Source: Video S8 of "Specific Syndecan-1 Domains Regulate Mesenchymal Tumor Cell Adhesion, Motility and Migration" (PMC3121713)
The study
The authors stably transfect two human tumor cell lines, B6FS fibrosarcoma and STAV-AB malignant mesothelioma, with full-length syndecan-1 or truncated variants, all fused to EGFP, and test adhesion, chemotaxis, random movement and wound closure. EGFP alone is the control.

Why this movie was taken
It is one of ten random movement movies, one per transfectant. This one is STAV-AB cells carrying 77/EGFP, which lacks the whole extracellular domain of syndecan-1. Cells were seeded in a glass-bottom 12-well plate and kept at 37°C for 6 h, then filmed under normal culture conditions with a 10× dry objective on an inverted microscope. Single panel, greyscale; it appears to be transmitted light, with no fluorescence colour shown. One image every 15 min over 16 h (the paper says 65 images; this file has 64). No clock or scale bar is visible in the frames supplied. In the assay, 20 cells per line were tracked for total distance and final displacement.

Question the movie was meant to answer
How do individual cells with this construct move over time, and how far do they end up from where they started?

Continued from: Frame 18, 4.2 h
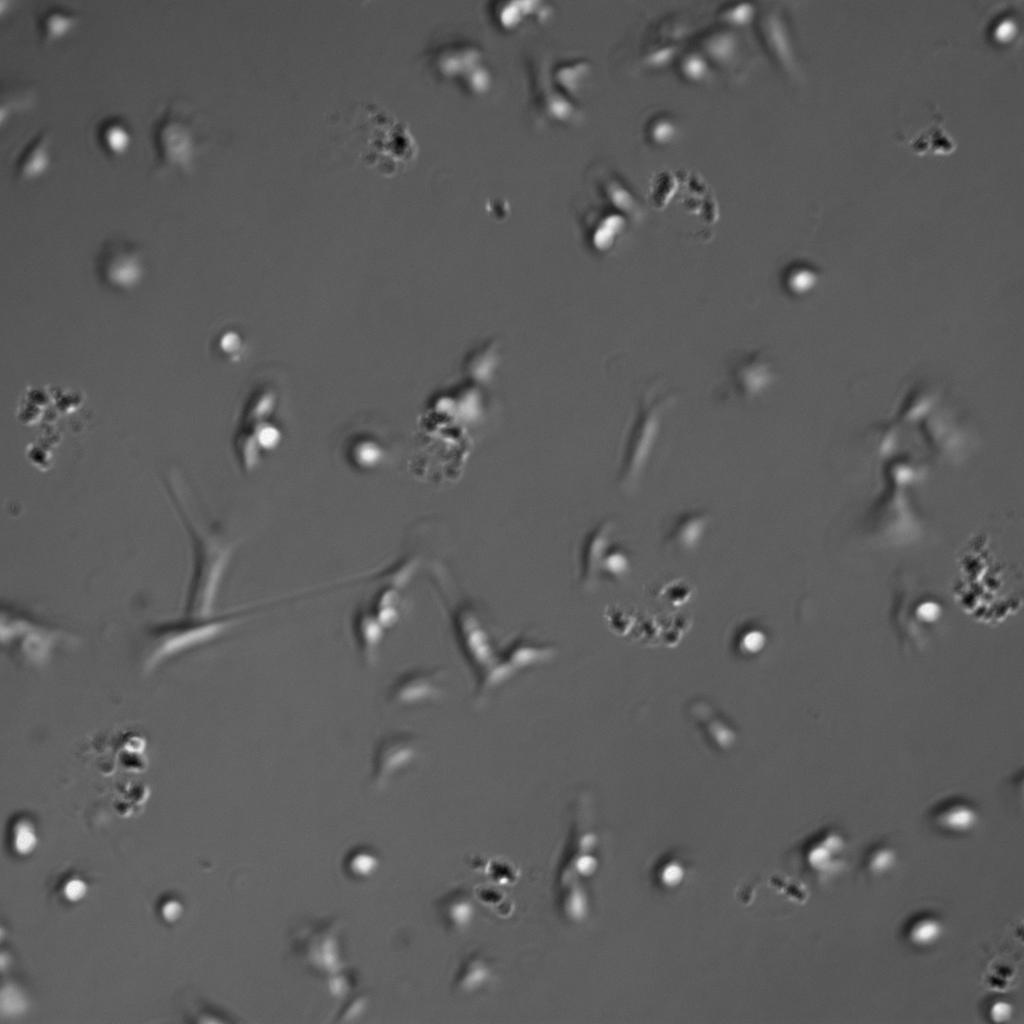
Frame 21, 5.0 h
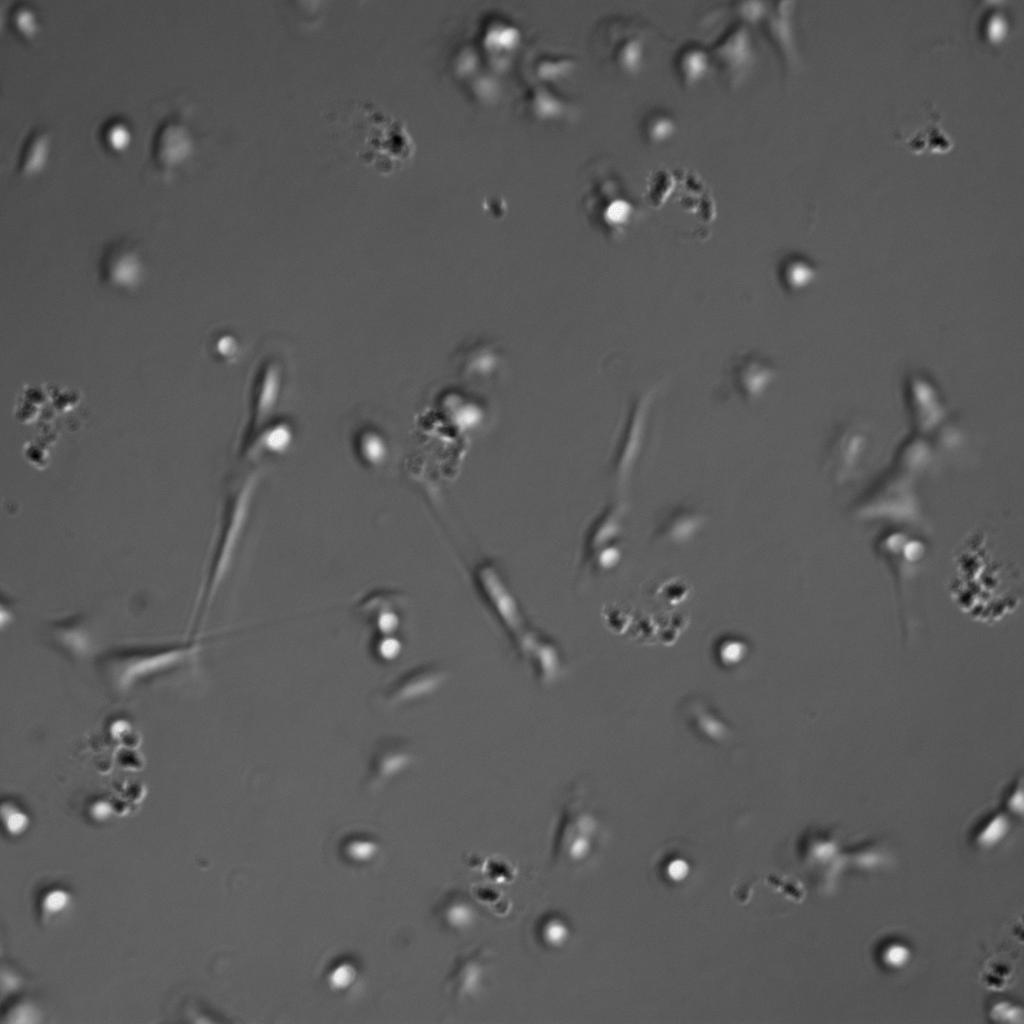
The elongated central cell now loses the grip that was holding its two ends apart. Its fan is still spread at 4.5 h, but by 4.8 h it has gone, and the thinned process stops at the adjacent round cells. Adhesion probably gave way there. By 5.0 h the body has moved farther the opposite way than drift explains, suggesting that partial rear release is at last turning stretch into displacement.

The neighbour joined to its body changes from forked to a straight spindle: one arm is lost while the other reaches the small cluster above. The spindle-shaped cell's slender process also keeps growing, well past the former fan, which weakens the idea that the fan was its target.

At the right, a round cell and its thin partner close on the broadly spread neighbour, with a long tail left behind. Contact tension or crawling could drive this.

Lower down, one cell separates from the lower-centre chain and rounds up by 5.0 h, again like recoil, while two lower-right cells spread into contact.

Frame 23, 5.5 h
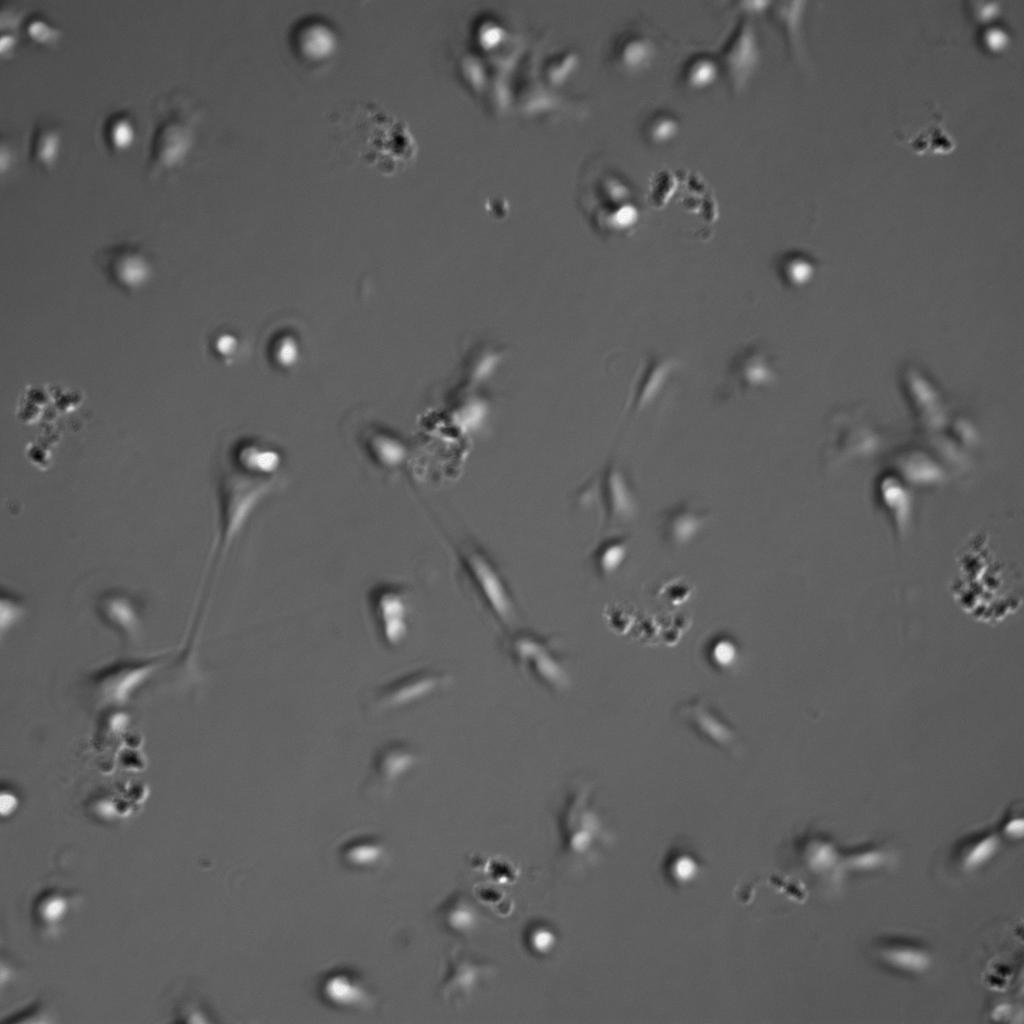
The neighbour joined to the elongated central cell now crawls more directionally. Its bulk advances toward the small cluster above and broadens into a fan there, while a long, thin tail stays anchored near the central cell. This fits a front extending faster than the rear releases. Drift is slight, and the central cell's body shifts the opposite way as its old process becomes fainter, so displacement continues from both sides of their junction.

The cell at the top of that cluster stays stretched until 5.2 h, then by 5.5 h is compact and set apart from the round pair, again like recoil after adhesion failure.

The spindle-shaped cell's slender process now meets an oval cell that has shifted and extended toward it, so both partners probably contribute to this contact. Meanwhile the spindle's body draws away from its lower partner, leaving a thin link.

At the right, the broadly spread cell withdraws its lamella and compacts as the tailed round cell moves against it. A round cell near the lower-right edge flattens into a spindle, showing that spreading is still under way.

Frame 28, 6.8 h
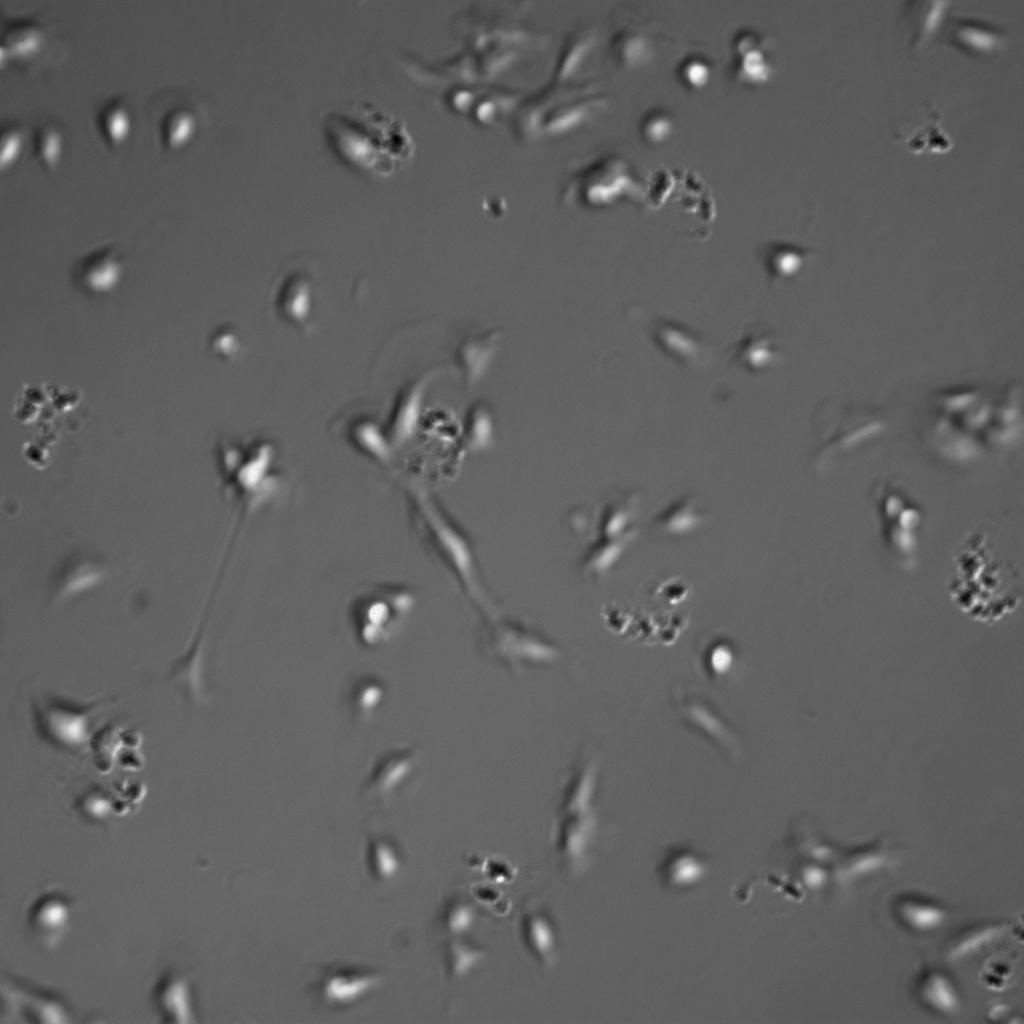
The spindle-shaped cell now converts extension into translocation. Its slender process thickens from 6.0 h as the cell body follows it toward the oval cell, with the field itself nearly still, leaving a stretched link to its lower partner. New adhesions along the process are probably bearing traction. Beside the oval cell, a thin lamella swells out over the central debris after about 6.0 h, and an elongated cell emerges along it by 6.8 h. It probably comes from the compact cells that overlapped the debris, so a cell that sat rounded for hours can spread and polarise within about 45 minutes.

The round cell at the top left of centre moves steadily toward the upper debris, about four cell widths in 75 minutes, elongating on the way: clearer evidence of persistent crawling than any single jump, though a round cell could partly drift.

The elongated central cell pulls away from its neighbour's tail, stretching their junction to a faint thread. That neighbour's front stalls and contracts into the bright cells above, its tail still anchored, so its directional advance was brief.

Tension also breaks contacts: the long thread right of centre is lost by 5.8 h and both ends retract, while the right-hand cluster splits apart.

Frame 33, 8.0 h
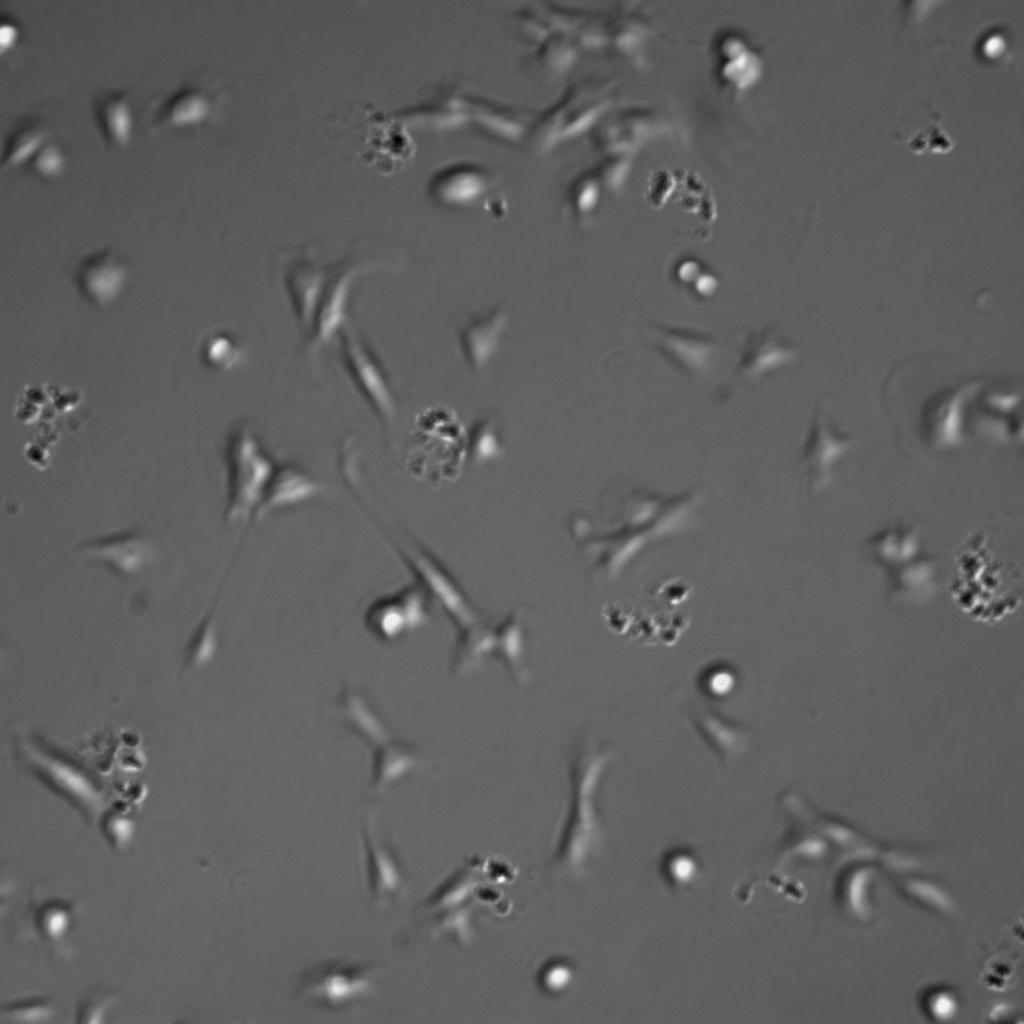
Polarised crawling now becomes coordinated. The cell that emerged beside the debris advances behind its curved, thin lamella, up and to the left, until it touches a third cell by 8.0 h. The oval cell stays in contact behind it, rounds briefly at 7.0 h, then respreads and by 7.8 h is a spindle pointing along its path. The leader may pull it mechanically, or the follower may crawl on its own traction.

The spindle-shaped cell reverses instead. Its process parts from the oval cell by 7.2 h, and its body slips back toward the lower partner while the process tip stays put, stretched to a thread. Its earlier translocation therefore adds path length but less displacement.

More cells are flattening: the bright cluster above the long tail spreads into two pale bodies, and lower-right cells link into a network.

Right of centre, a long-rounded cell is replaced at 8.0 h by two smaller round bodies about three cell widths away. They differ somewhat in size, but together they have about the area expected if the round cell had split in two. Division is therefore plausible, but the jump leaves drifting cells possible.

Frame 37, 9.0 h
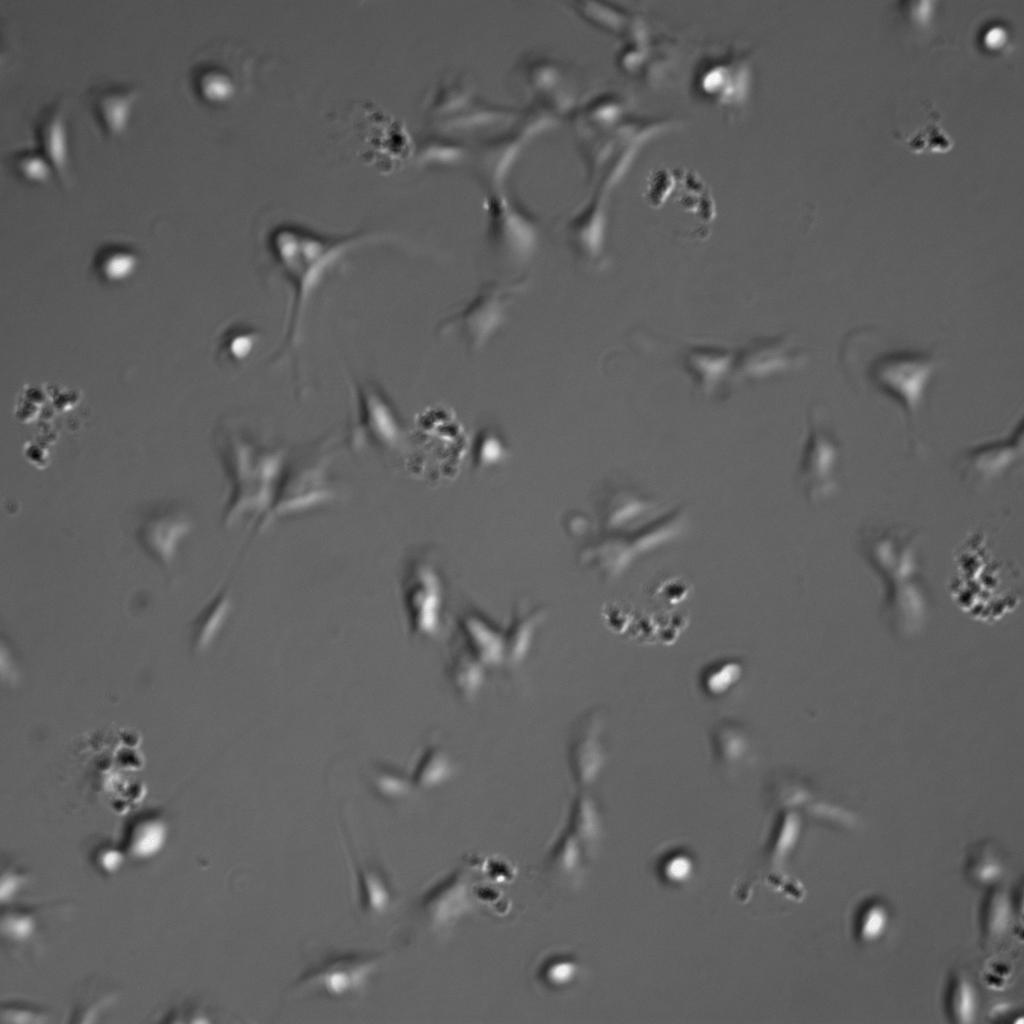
Cells that had begun crawling together now separate. The follower parts from the leader and backs steadily toward the central debris, trailing a thin thread, while the leader stays arched between its curved front and a long tail that forks at its end. Shared traction did not hold, so coordinated travel was brief.

The two small round bodies travel far leftward by 8.2 h, then lodge on the third cell by 8.5 h. This supports passive drift; whether they are sisters remains unknown.

The spindle-shaped cell's process thins and vanishes by 8.8 h. Its body shortens against its lower partners, while a small tip remains, perhaps a severed fragment. Its earlier advance has largely been undone.

Below the upper network, two cells spread downward while drawing out strands that open a rounded gap, suggesting traction against retained contacts. Elsewhere adhesion fails: the elongated cell beside the lower-left debris rounds up by 8.5 h, and the lower-right network splits. The cluster above the long tail keeps flattening.

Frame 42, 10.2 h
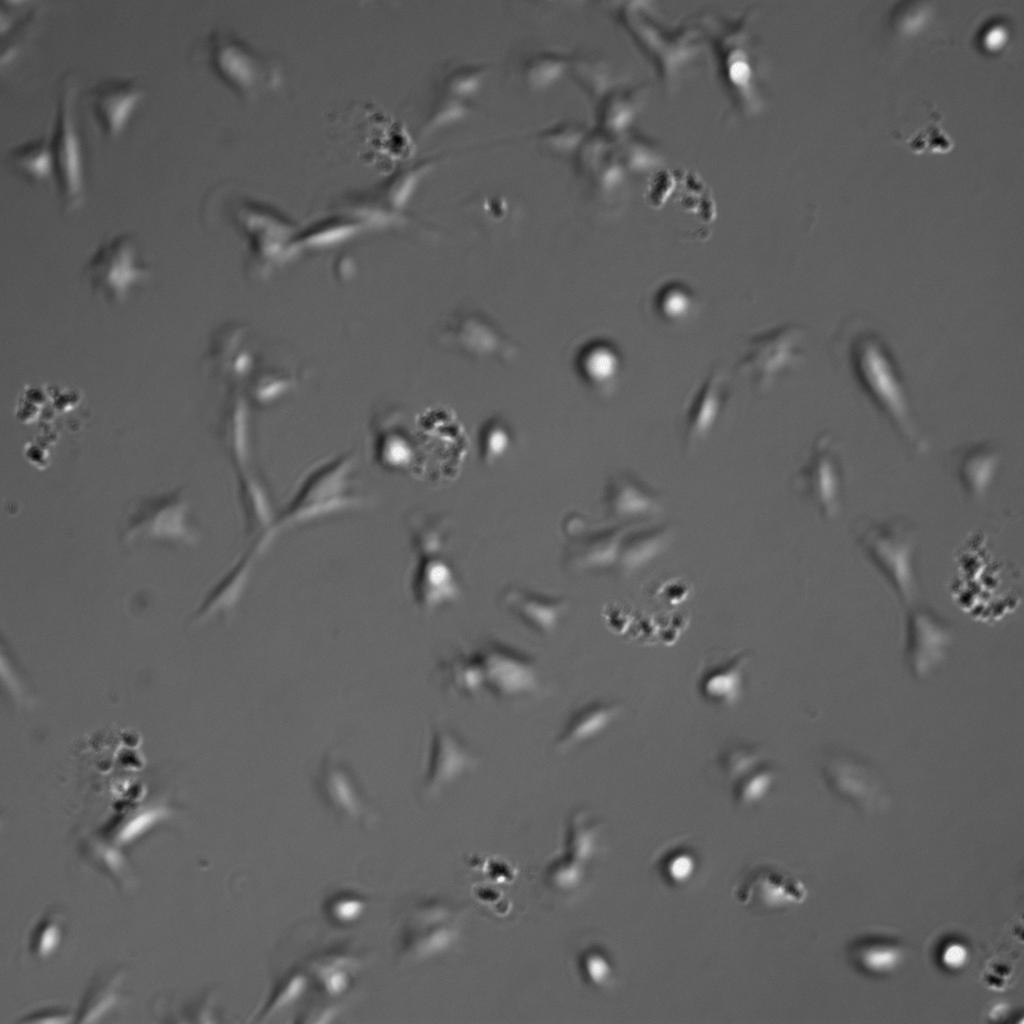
Cells pulling away from the upper network now lose their grip, so stretch ends in release and rounding rather than sustained crawling. The right-hand strand cell loses its strand by 9.2 h and rounds up slightly ahead of its former front: it let go at the network end, so here release carries the body forward rather than back. Its left-hand counterpart reaches the cell below, then leaves the network by 9.5 h. The two released cells briefly join, then separate, and both are refractile spheres by 10.2 h. Debris is nearly still, so drift of the field does not explain their displacement, although floating could contribute once they round.

The leader's downward tail withdraws by 9.5 h, while elongated cells bridge it to the network. As the network's right side compacts, their connection thins to a thread, as expected under tension. The follower rounds against the central debris.

The left-central cells instead align into a long chain. Its lower spindle shortens the gap along its former link, while an upper arm reaches a round cell that becomes two small bodies by 10.0 h. Division is plausible but unproven.

Several left-side round cells flatten or grow spikes, so spreading continues about 16 h after seeding.

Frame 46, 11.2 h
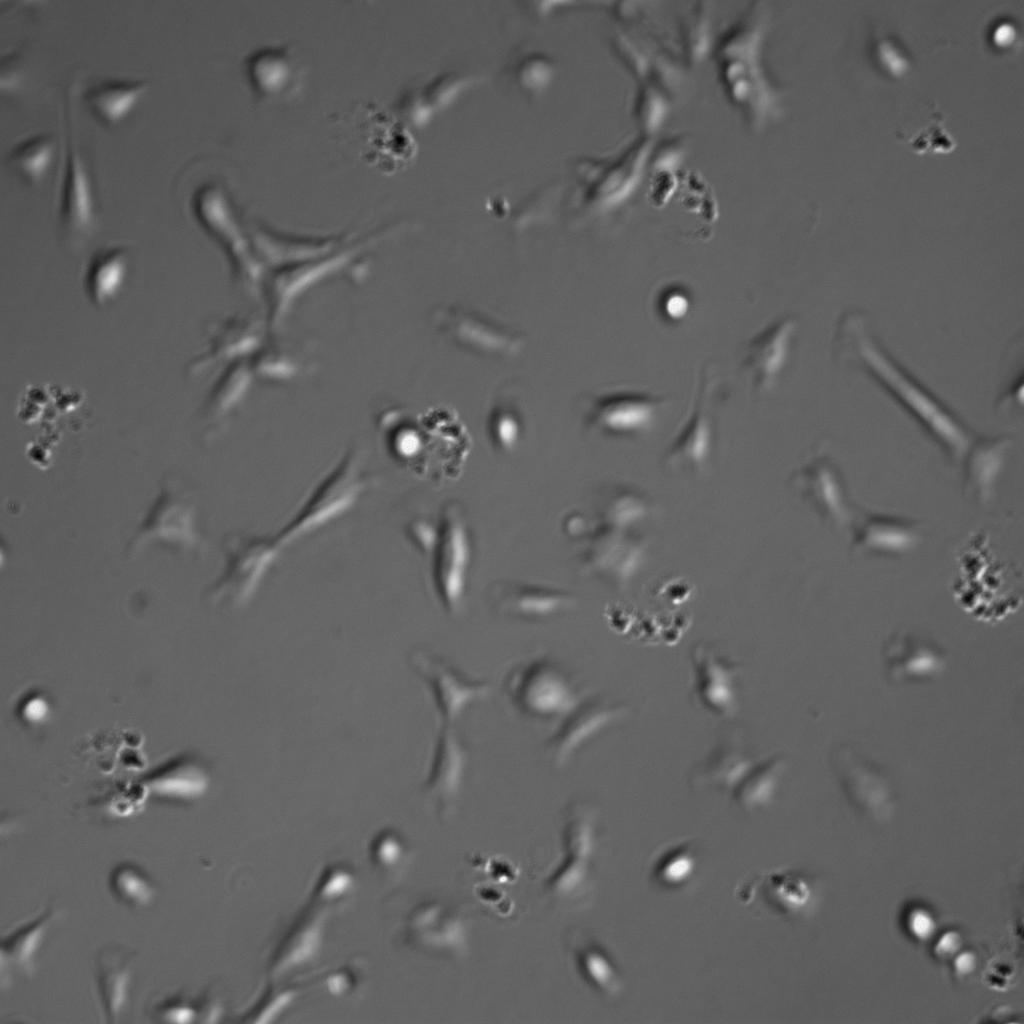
Stretched cells again fail at their links, but several released cells now respread. The long left-central chain parts between 10.2 and 10.5 h: its upper member snaps back to the small cluster above, and the lower partner bunches at the remaining junction. The two small bodies there become spiky and spread, compatible with daughters but not proof. The joined pair at the right also parts and compacts in the same step.

Of the two refractile spheres from the upper network, one shifts and elongates into a spindle by 11.0 h, so rounding did not mean death; the other elongates briefly and rounds again, as if its grip failed. The bright body below the central debris likewise flattens into a long spindle with a side branch; it was a lobed cluster for hours before, so it probably holds more than one cell.

The leader's bridge to the network is lost by 10.5 h. Its curved front advances upward, while an arm from its group reaches the cluster below. At the right, the long cell keeps its fan fixed and stretches until its rear meets a neighbour, gaining length more than displacement.

A lower-right round cell is replaced almost in place by two small bodies at 11.2 h, making division plausible.

